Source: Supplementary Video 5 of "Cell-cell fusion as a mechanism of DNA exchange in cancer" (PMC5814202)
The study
The authors use a Cre-loxP system to ask whether and how molecular information passes from cancer cells to non-cancer cells. Mouse B16 melanoma cells carrying a GFP-Cre cassette are grown with cells from reporter mice, whose tdTomato gene is blocked by a floxed stop and is switched on only if Cre acts on it.

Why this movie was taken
It is live confocal imaging of B16-GFP-Cre cells added to adherent reporter mouse embryonic fibroblasts (MEF). Here the MEF were left unlabelled, unlike the other videos, which used CellTracker Blue. Green is GFP (B16-GFP-Cre cells at the start); red is tdTomato. MEF with the reporter off carry no colour. Single panel, from about 2 to 20 h of co-culture; the methods give images every 3–4 min, but the interval between movie frames is unsure. No clock is printed. Scale bar 50 µm.

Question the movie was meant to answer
Does tdTomato appear in any cell during co-culture, when, and what did that cell look like beforehand?

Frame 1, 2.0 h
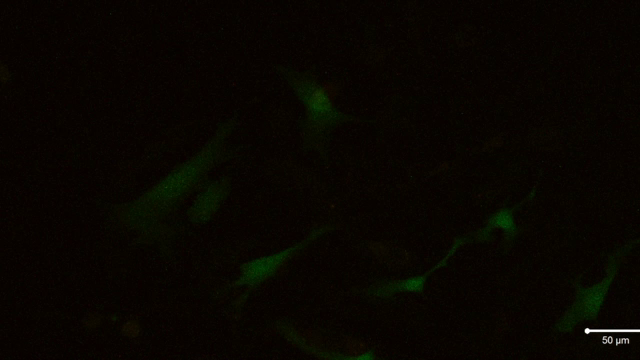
The system is a mixed culture of two mouse cell types with a genetic switch divided between them. The B16 melanoma cells make GFP and Cre; the reporter fibroblasts hold a tdTomato gene silenced by a floxed stop. Cre must reach a reporter genome and cut out the stop, after which tdTomato still has to be transcribed, translated and matured, so its signal should lag recombination by hours. Cre could arrive as protein or mRNA, in vesicles or through cell contacts, or the two cells could fuse and share cytoplasm. Transfer without fusion predicts tdTomato in a previously dark fibroblast, perhaps with little GFP; fusion predicts it in a cell that already carries GFP.

At 2 h the switch looks off: no cell shows clear tdTomato, and the weak signal in a few small round bodies is equal in both channels, so it is probably autofluorescence. Several GFP-positive cells have already attached and spread into spindles with thin processes, one of which seems to link two cells. A long, broad cell and its smaller neighbour in the close-up carry diffuse GFP at about half the peak brightness of most B16 cells. They may be low-expressing or flatter B16 cells, or GFP diluted into a fibroblast by early fusion; this frame cannot decide. The fibroblasts are nearly invisible: a few extremely faint, spread outlines between the GFP cells are probably theirs, but most of their contacts cannot be seen.

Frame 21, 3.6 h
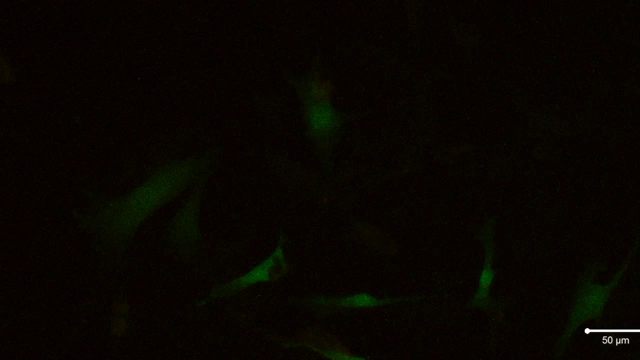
The melanoma cells are crawling, and the reporter is at most just beginning to switch on. The broad, dimly GFP-positive cell gains a trace of tdTomato signal from about 3 h, barely above background, while the brighter B16 cells gain none. If it continues, this would be early expression in a cell that received Cre before imaging began.

The two B16 cells that seemed linked have parted, so the link was a transient contact or a thin bridge, not lasting cytoplasmic continuity. By 2.6 h a gap separates them; one cell shortens its trailing process and becomes a flat bipolar spindle by 3.4 h, while the other travels several tens of micrometres and re-elongates. Such extension and retraction is probably actomyosin-driven, and repeatedly brings B16 membrane against unseen fibroblasts.

Another B16 cell withdraws its long process after 3.0 h, and its front now surrounds a GFP-free gap, perhaps a fork around a dark neighbour or a vacuole. The broad dim cell and its smaller companion overlap, then separate, arguing against their fusing with each other. Their GFP stays dim, so their identity remains open. Weak signal beside the upper GFP cell persists without clear growth, probably autofluorescence.

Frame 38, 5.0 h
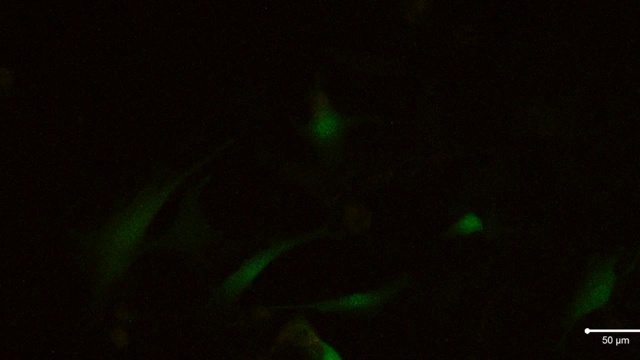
The reporter is probably coming on in the broad, dimly GFP-positive cell. Its diffuse tdTomato signal, still very weak, has about doubled since 3.6 h and now outlines the cell's body and process, while its GFP stays level. Bright B16 cells show no such signal, so GFP bleed-through cannot explain it. Its companion, also dimly GFP-positive, does not rise in the same way.

The melanoma cells keep reshaping. One B16 cell completes a clear migration step: its body advances, the tail thins by 4.2 h and is drawn in by 4.7 h, leaving a compact cell. This probably reflects rear adhesions releasing under actomyosin tension, with GFP concentrating as the cell thickens.

The forked B16 cell closes its gap and elongates, leaving behind a small, faint body that had sat in the fork. That favours a wrapped neighbour or debris over the vacuole I suggested, and shows intimate contact can end without visible fusion.

A faint GFP-poor cell in the middle rounds up from an elongated shape, perhaps a fibroblast preparing to divide or detaching. The broad cell narrows and extends a process; its companion spreads and dims, probably by flattening.

At the lower edge, a weakly tdTomato-channel-positive body pressed against a GFP cell is more distinct. Its signal is equal in both channels, so rounding of an autofluorescent cell is likelier than reporter expression.

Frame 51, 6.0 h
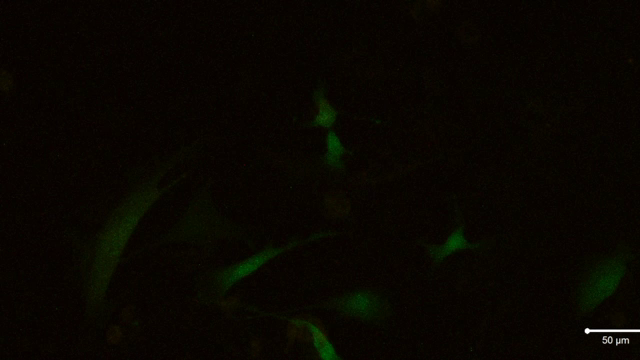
One B16 melanoma cell has probably divided, so the culture gains a GFP-positive cell by proliferation, not by transfer. The upper cell is still spread with thin processes at 5.7 h, is a compact, bright oval at 5.8 h, and by 6.0 h is replaced by two smaller GFP cells meeting at a narrow point, already respreading. That sequence fits mitotic rounding and cytokinesis, with each daughter inheriting GFP and presumably Cre. New images arrive only about every 16 min and are repeated in between, so the true duration of mitosis cannot be read.

The mixed signal in the upper daughter is no sign of recombination: it lies where the weak autofluorescent-looking body already sat. The broad cell is different. Its tdTomato signal rises by a further quarter or so over this hour while its GFP hardly changes, which fits reporter protein accumulating in a cell that already holds B16 GFP. The faint body at the lower edge is partly covered as the adjoining GFP cell extends a process across it.

The compact migrating cell re-extends protrusions, while the lower spindle shortens. The rounded GFP-poor cell persists undivided, making my suggestion of imminent division less likely.

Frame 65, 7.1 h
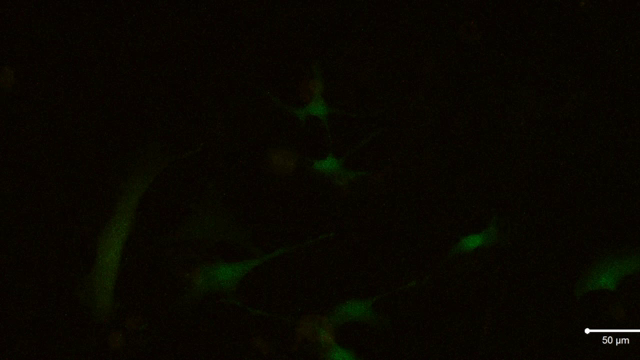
The reporter is now detectably on in the broad, dimly GFP-positive cell: its tdTomato signal has risen steadily since about 3 h and gains nearly another third in this hour, while GFP stays almost level. Bright B16 cells lack it, which rules out GFP bleed-through, and a steady climb does not fit fixed autofluorescence. Because GFP was present before tdTomato, a B16–fibroblast hybrid is the likeliest identity.

The two presumed daughter B16 cells are separating, which supports the division call. By 6.4 h a gap opens between their bodies, spanned by a fine GFP-positive thread that persists at 7.1 h, either an unsevered midbody bridge or a retraction fibre. The lower daughter spreads sideways, probably rebuilding adhesions after mitosis.

The compact migrating cell polarises, contracts to a bright oval by 7.0 h, then re-elongates. Its tail seems to meet a process from the B16 cell below, then a gap appears: another transient contact without visible fusion. The faint rounded cell now lies beside the lower daughter, so it is probably motile or loosely attached. Its weak signal stays equal in both channels, which fits autofluorescence.

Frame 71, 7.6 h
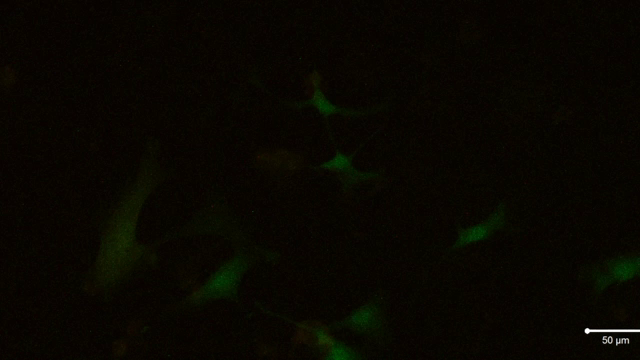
The melanoma cells are drawing in long processes and repolarising, while the broad cell goes on accumulating tdTomato. Two B16 cells lose processes: the formerly forked cell pulls back its long extension and becomes compact, and the process that the lower cell had pointed at the migrating cell disappears. Adhesion release and actomyosin contraction probably drive this. All cells look static until 7.3 h and then shift together, because each image is repeated for about 16 min, so the speed of retraction cannot be read.

The daughters stay joined by the fine thread, so it is at least long-lived; the upper daughter narrows into a spindle.

The broad cell loses its thin tip, widens and pushes out a side protrusion toward its dim companion, so it is a live, motile cell. Its tdTomato rises by about a quarter in half an hour and its balance moves further from GFP, which favours reporter expression in a hybrid over autofluorescence. The companion, with similar dim GFP, shows no matching rise.

The faint rounded cell lengthens, which fits respreading and argues against my suggestion that it was detaching. Division into two unresolved daughters remains possible.

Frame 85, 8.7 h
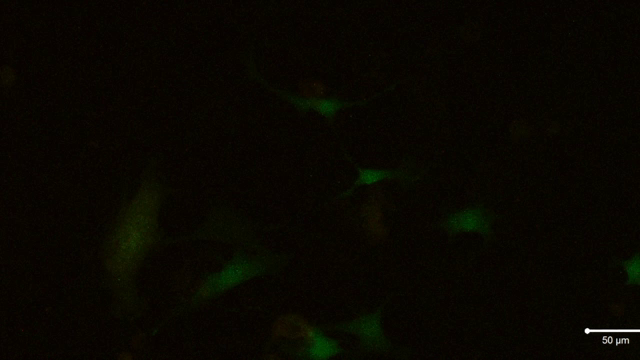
The B16 melanoma cells keep migrating, and the broad cell keeps building up tdTomato. The compact migrating cell shows a clear step: it stretches a tail by 8.2 h, the tail shrinks to a small GFP-positive knob by 8.6 h, and it is gone at 8.7 h as the body broadens. This is probably rear release and recoil, although a shed fragment is possible. The cell at the field's edge similarly shortens its tail while leaving view.

The daughters move further apart. The upper one extends two long, thin arms, while only a faint thread still points from the lower one toward it, so a lasting cytoplasmic bridge is uncertain.

The faint GFP-poor cell leaves its place by 8.0 h, and a similar one appears below the lower daughter, probably the same motile cell.

At the lower edge, the tdTomato-channel body looks rounder and more separate as the GFP process over it withdraws, so overlap explains much of its earlier mixed signal. The broad cell draws in its side protrusion. Its tdTomato rises by about a quarter and outpaces its GFP, so thickening, which would raise both together, cannot be the whole cause.

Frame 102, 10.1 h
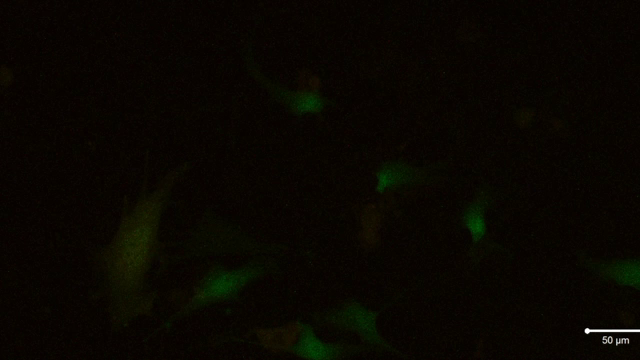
The broad cell continues to switch on: its tdTomato rises by about 40% between 8.7 and 10.1 h, faster than its GFP, and its balance keeps moving toward tdTomato. By 10.1 h it has fanned out into several pointed protrusions. This steady accumulation in a cell that already held dim GFP fits reporter expression in a B16–fibroblast hybrid. The faint GFP-poor cell below the lower daughter serves as a comparison: its weak signal stays equal in both channels and does not climb, so neither focus nor autofluorescence explains the broad cell.

The faint body at the lower edge changes from rounded to a flattened wedge between 9.2 and 9.6 h, so it is probably a living, spreading cell rather than debris.

The daughters' connection has ended: the thread fades and is gone by 10.1 h. The lower daughter draws in its rear processes and broadens away from its sister, while the upper loses one arm, both probably repolarising. The migrating B16 cell elongates, contracts and turns, and the cell at the field's edge moves back into view.

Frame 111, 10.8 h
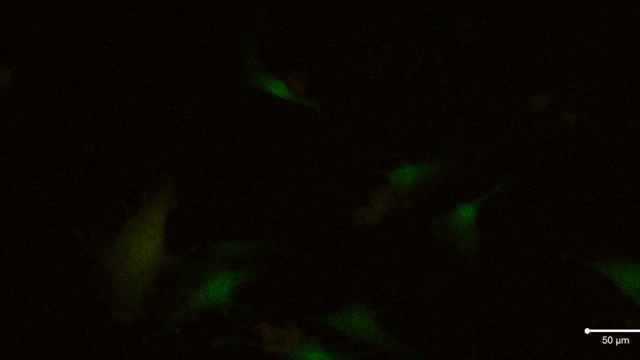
The broad cell keeps accumulating tdTomato while it changes shape. It draws in its long upper protrusions and becomes more compact, and its whole-cell tdTomato rises by nearly a fifth, ahead of its GFP, so its balance shifts further toward the reporter. A compacting cell would brighten in both channels equally; the changing balance therefore points to new protein. Its dim GFP companion narrows and comes close to the B16 cell below, but their outlines do not visibly merge, and the companion remains without tdTomato.

The migrating B16 cell repolarises: it sends a thin process downward by 10.6 h, then loses it and by 10.8 h has a broad fan below and a new thin process opposite. The upper daughter moves its body back along its long arm, leaving a tapered process behind, probably through rear contraction.

The GFP-poor cell stretches toward the lower daughter and almost touches it, becoming lobed. Such contact could permit transfer, but any tdTomato made after it should appear hours later, so its present faint signal cannot result from this contact.

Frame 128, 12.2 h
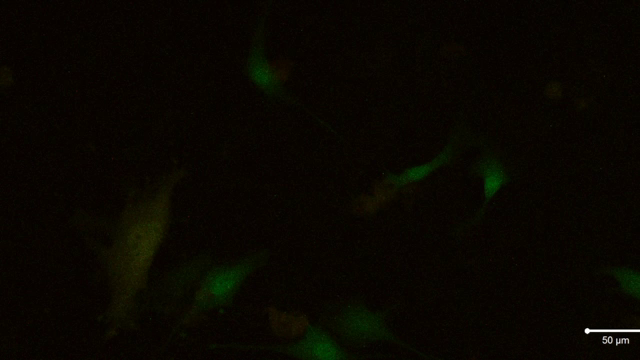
The migrating B16 cell reverses its polarity while the broad cell goes on accumulating tdTomato. The migrating cell's broad lower fan collapses by 11.4 h and narrows to a short tail by 11.7 h. A new fan opens on the opposite side, and the body advances that way, trailing a thin process by 12.2 h. This fits the old front becoming a contractile rear, probably through Rac-driven protrusion and Rho-driven contraction.

The lower daughter narrows into a spindle reaching toward this cell, while its rear stays against or overlaps the GFP-poor cell. That contact now lasts over an hour, offering an opportunity for transfer, but the GFP-poor cell neither fills with GFP nor brightens in the tdTomato channel, so there is no sign of fusion. The upper daughter moves away from its lengthening trailing process.

The broad cell narrows and extends a lower tail. Its tdTomato rises by about a fifth while its GFP gains only a few per cent. A steady autofluorescent background would not do this; slow reporter accumulation fits.

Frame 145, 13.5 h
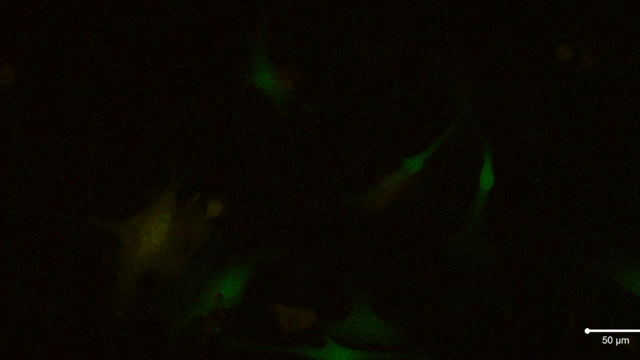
The migrating B16 cell reverses polarity again, this time after its upper front appears to meet the lower daughter's leading process around 12.4–12.9 h. Its tail then widens into a faint lamella, the upper fan collapses, and by 13.5 h it is a spindle with its broad end downward. Contact inhibition of locomotion could explain this, though the cell has also turned without an obvious partner. The touch ends without visible fusion.

The broad, reporter-positive cell spreads from an elongated form into a star with a wide side lamella. Its tdTomato rises by nearly another fifth while its GFP holds level, so the two signals are now almost balanced. At 13.5 h a rounded, dual-signal body about 15 µm across appears beside that lamella. It could be a large bleb, a rounded-up protrusion or a loose cell that settled there.

The lower daughter stays against the GFP-poor cell, their signals lying mostly side by side, which favours overlap over mixed cytoplasm. At the lower edge, the faint wedge-shaped cell separates from its B16 neighbour, confirming they are distinct cells.

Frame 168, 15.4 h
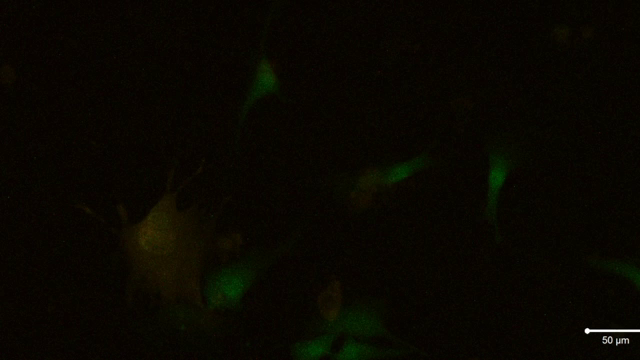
The broad cell spreads and its balance crosses over to favour tdTomato by about 14.3 h, while B16 cells gain none. Whole-cell tdTomato rises by over a third as whole-cell GFP also rises slightly, so reporter protein is accumulating rather than GFP simply being lost; the sheet looks dim because the cell is spreading thin. From about 14.8 h its bright centre resolves into at least two abutting rounded outlines with dark, nucleolus-like spots, possibly two nuclei. Melanoma–fibroblast hybrids in other work hold one or two nuclei (PMC4926360), so this would fit a hybrid but does not prove one. The rounded body beside its lamella is gone by 14.2 h; similar knob-tipped projections appear at 14.7 h, then thin arms, so it was probably a protrusion or bleb. The dim companion slips against the lower margin as a faint GFP-only sheet and stays without tdTomato of its own.

The B16 cell at the lower edge probably divides, rounding into a bright, compact body by 14.8 h and becoming two adjacent GFP cells by 15.1 h, as in the earlier division.

The lower daughter slides along and partly off the GFP-poor cell, which gains no obvious GFP, strengthening overlap over fusion. The migrating B16 cell reverses again, its lower lamella narrowing to a tail while a fan opens opposite.

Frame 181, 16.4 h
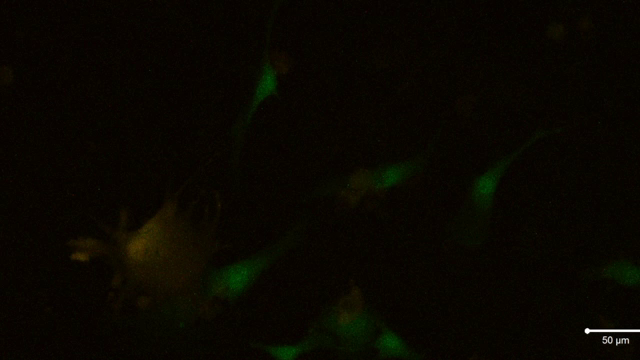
The broad cell keeps making tdTomato while its GFP persists: whole-cell tdTomato rises by about a quarter in this hour, continuing its earlier steady climb. From about 16.1 h its bright centre also sharpens in both channels along one margin and in new bulges, so that sudden local brightening is partly thickening or condensation rather than a burst of expression. The slower drift of the balance toward tdTomato is the better evidence for reporter accumulation in a GFP-containing hybrid. The cell is very active: an arm toward the neighbouring B16 cell extends by 15.7 h, thins and withdraws, while a rounded swelling on the opposite side becomes bright, lobed fingers by 16.4 h. Cortical contraction driving blebs or retracting lamella is likely. The adjoining B16 cell elongates but stays distinct, so no fusion is seen.

The two new GFP cells at the lower edge move tens of micrometres apart, supporting division. The migrating B16 cell reverses again: its old tail retracts by 15.7 h, then a lamella spreads there as a long process trails opposite. The upper daughter slides off the faint body, supporting overlap.

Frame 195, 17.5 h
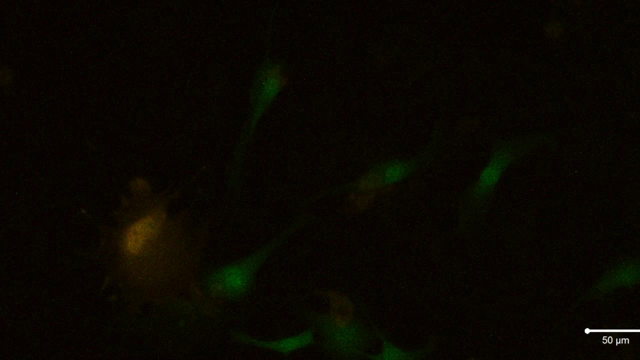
The broad dual-signal cell remains the best reporter candidate: its body keeps brightening with a balance toward tdTomato, while neighbouring B16 cells show no matching rise. By 17.4 h the brightest signal fills an oval region with small dark spots, probably the nucleus and thick perinuclear cytoplasm with vesicles excluding the fluorophores, while the surrounding sheet stays faint. Part of the gain is therefore probably thickness, but with persistent GFP it still fits slow tdTomato accumulation in a GFP-containing hybrid. The bright fingers are gone by 17.0 h; a rounded lobe opens by 16.8 h, enlarges, withdraws by 17.4 h and another appears at 17.5 h. Such cycles suggest failed lamellae or blebs driven by cortical contraction, in a cell that stays attached.

The adjoining B16 cell sends a long process toward the lower daughter's, and they nearly meet, without visible mixing. The migrating B16 cell reverses again, its long upper process widening into a lamella. The upper daughter slides back over the faint body, again favouring overlap.

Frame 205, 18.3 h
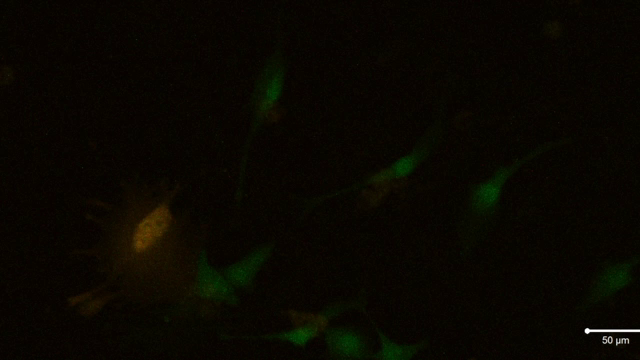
The B16 melanoma cell beside the broad cell has probably divided. It withdraws the long process that nearly met its neighbour's, becomes a compact, bright body by 17.8 h, and is two GFP cells by 18.1 h. Both are respreading and dimming by 18.3 h, probably as they flatten. As in the earlier divisions, GFP passes by inheritance; neither daughter gains visible tdTomato, although one borders the broad cell.

The broad cell's balance drifts further toward tdTomato: its reporter signal still creeps up while its GFP no longer does. Its bright oval now has a sharper edge and persistent dark spots that look like nucleoli, and both fluorophores probably enter the nucleus. At about 40 by 20 µm, it is very long for one nucleus; two abutting nuclei, as expected of a recent hybrid, would explain it, but one stretched or polyploid nucleus would too.

Its upper lobe lengthens by 17.8 h and is gone by 18.1 h, while fingers grow at the opposite margin, continuing its protrusion–retraction cycles.

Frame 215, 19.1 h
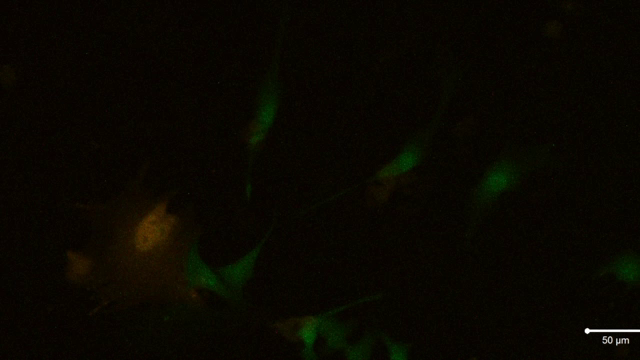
The melanoma population keeps growing by division. At the lower edge a spread B16 cell becomes a bright oval by 18.6 h and two small round bodies meeting at a narrow point by 18.9 h, and these flatten and dim by 19.1 h. This again fits mitotic rounding, cytokinesis and respreading, with GFP inherited and no visible tdTomato gained.

The broad cell's balance moves further toward tdTomato. Its bright centre no longer brightens, but tdTomato summed over the whole cell still rises by several per cent while GFP falls slightly. Slow accumulation therefore continues, now with some GFP loss, dimming or change in focus. Its marginal fingers thicken, become lobed by 18.9 h and are gone by 19.1 h, when a compact lobe stands further along the margin, probably through continued cortical contraction. The bright oval now ends in two points, so thick cytoplasm probably adds to the nuclear signal.

The adjoining B16 daughters sharpen and one extends a thin process, without visible mixing with the broad cell. The migrating B16 cell withdraws its upper process and broadens, while the upper cell's tail shortens to a knob, probably rear retraction.

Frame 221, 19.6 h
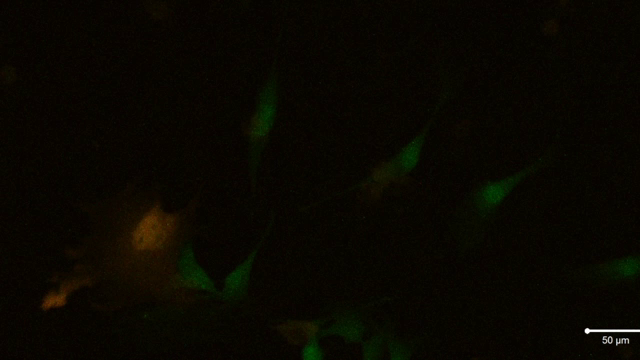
The broad cell's balance shifts further toward tdTomato by 19.6 h, because its reporter signal still edges up while GFP slips; it remains the only cell in which the reporter is convincingly on. Its compact marginal lobe elongates outward by 19.4 h and then condenses into a narrow arm with a bright, lobed tip. This probably reflects a lobe collapsing under cortical contraction, with thickness adding to the brightness. The tip carries both fluorophores, at a balance close to or slightly more toward tdTomato than the bright centre and the thin sheet. Both proteins thus seem to mix freely through one cytoplasm.

The neighbouring B16 daughters separate until only their tips nearly touch, and neither gains visible tdTomato. The migrating B16 cell repolarises, extending a tapered process upward while its lower lamella fades. The lower daughter of the first division slides off the GFP-poor cell again, leaving two distinct signals, which supports overlap.

Overall, this cell carried dim GFP from the start, and tdTomato has accumulated in it almost continuously since about 3 h. That favours a fusion hybrid formed before imaging, but no fusion was seen, and Cre transfer without fusion remains possible.

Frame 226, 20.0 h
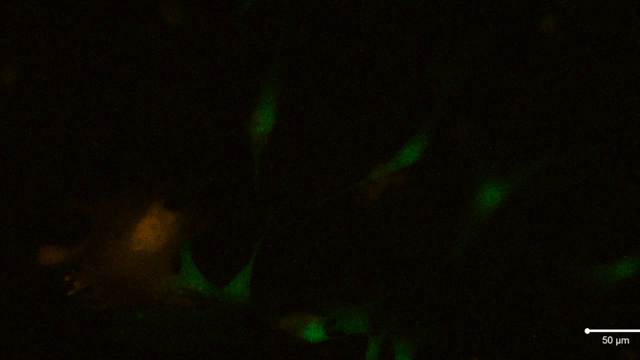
The broad cell ends the movie as the only convincing reporter-positive cell. Its tdTomato-shifted balance holds, while GFP persists in the bright nuclear region with its dark spots. Its margin is still cycling: the bright-tipped arm is gone by 19.9 h, leaving small stubs or fragments, while a rounded lobe swells out further along the edge, where only a faint bump had stood. This probably reflects contraction at one site and blebbing or protrusion at another.

The adjoining B16 daughter narrows, and a signal-free gap opens along part of its border with the broad cell, which argues against fusion between them. At the lower edge, a compact B16 cell moves against the faint wedge-shaped cell; their signals stay mostly side by side. The migrating B16 cell shortens and loses definition in its upper process.

So tdTomato accumulates in one cell, from about 3 h onward. That cell was already broad and dimly GFP-positive, favouring a pre-existing hybrid, but its origin was not observed. A faint GFP-only sheet, probably its old companion, lies along its lower margin without tdTomato.

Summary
The B16 melanoma cells supply Cre and GFP, and the fibroblasts hold a silenced tdTomato gene. The reporter lights only after Cre reaches its genome and tdTomato is made and matures. Throughout, B16 cells crawl by extending, contracting and repolarising. They probably divide at about 6, 15, 18 and 19 h, passing on GFP without visible tdTomato. Their many contacts end without visible fusion.

One broad cell behaves differently. At 2.0 h it has diffuse GFP at about half the peak brightness of most B16 cells and no tdTomato. A trace of tdTomato appears at about 3 h, is clear by 5–6 h, and then rises almost continuously to 20 h, with no sudden onset. Its balance crosses over to favour tdTomato near 14 h. GFP summed over the cell does not fall until after about 17 h, so the shift is mainly new tdTomato. Bright B16 cells and the faint autofluorescent bodies show no such climb. From about 13.5 h the cell spreads into a star-shaped sheet, roughly doubling its early area, whose margin repeatedly protrudes and retracts.

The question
Partly answered. tdTomato appears in one cell, from about 3 h. Beforehand that cell was attached, broad and dimly GFP-positive. GFP before tdTomato favours a B16–fibroblast hybrid formed before imaging, with B16 GFP diluted into a larger cell. The study's companion movies with dye-labelled fibroblasts support this sequence. In one, a bright B16 cell loses about a third of its GFP within some 15 min while a neighbouring dye-labelled fibroblast fills with it, and tdTomato follows about 8 h later; in another, diffuse GFP precedes tdTomato by about 6 h. Here the delay after the first frame is only about 1 h, so GFP and Cre must have entered earlier, very early in the co-culture. The nominal 2 h start may also be too early. This movie shows neither the fusion nor the cell's parents, so GFP-Cre transfer without fusion is not excluded here. No initially dark cell switches on; the faint bodies stay weak and equal in both channels.

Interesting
1. The tdTomato-positive cell does not divide during 18 h, while several B16 cells do. At about 15 h its bright centre resolves into at least two abutting rounded outlines with nucleolus-like spots; later it is one oval about 40 by 20 µm. Two nuclei would fit a hybrid: fusion first gives cells with two or more nuclei (PMC7084716), and the reporter-positive cell of a companion movie shows two. One stretched nucleus is also possible. Confidence: moderate. Test: label parental nuclei differently, measure DNA content and follow longer.

2. Its margin becomes spread and unusually active, with lobes and fingers cycling from about 13.5 h. This could reflect altered cortical tension, mixed parental adhesion machinery or stress; a reporter-positive cell in a companion movie collapses and dies, but this one is still attached at 20 h. Confidence: high for the behaviour, low for its cause. Test: image actin and myosin, inhibit ROCK, and compare hybrids with both parents.

3. Two neighbours stay off. A smaller companion with similar dim GFP flattens into a faint sheet without tdTomato, and a faint GFP-poor cell touches a B16 cell repeatedly from about 10.8 h without gaining GFP or tdTomato. Dim GFP or contact alone may therefore be insufficient. However, the companion may be a flat B16 cell with no reporter, the GFP-poor cell may not be a fibroblast, and the lag may exceed the movie. Confidence: moderate. Test: label fibroblasts, score contacts against switching, and compare transwell or vesicle-only exposure.

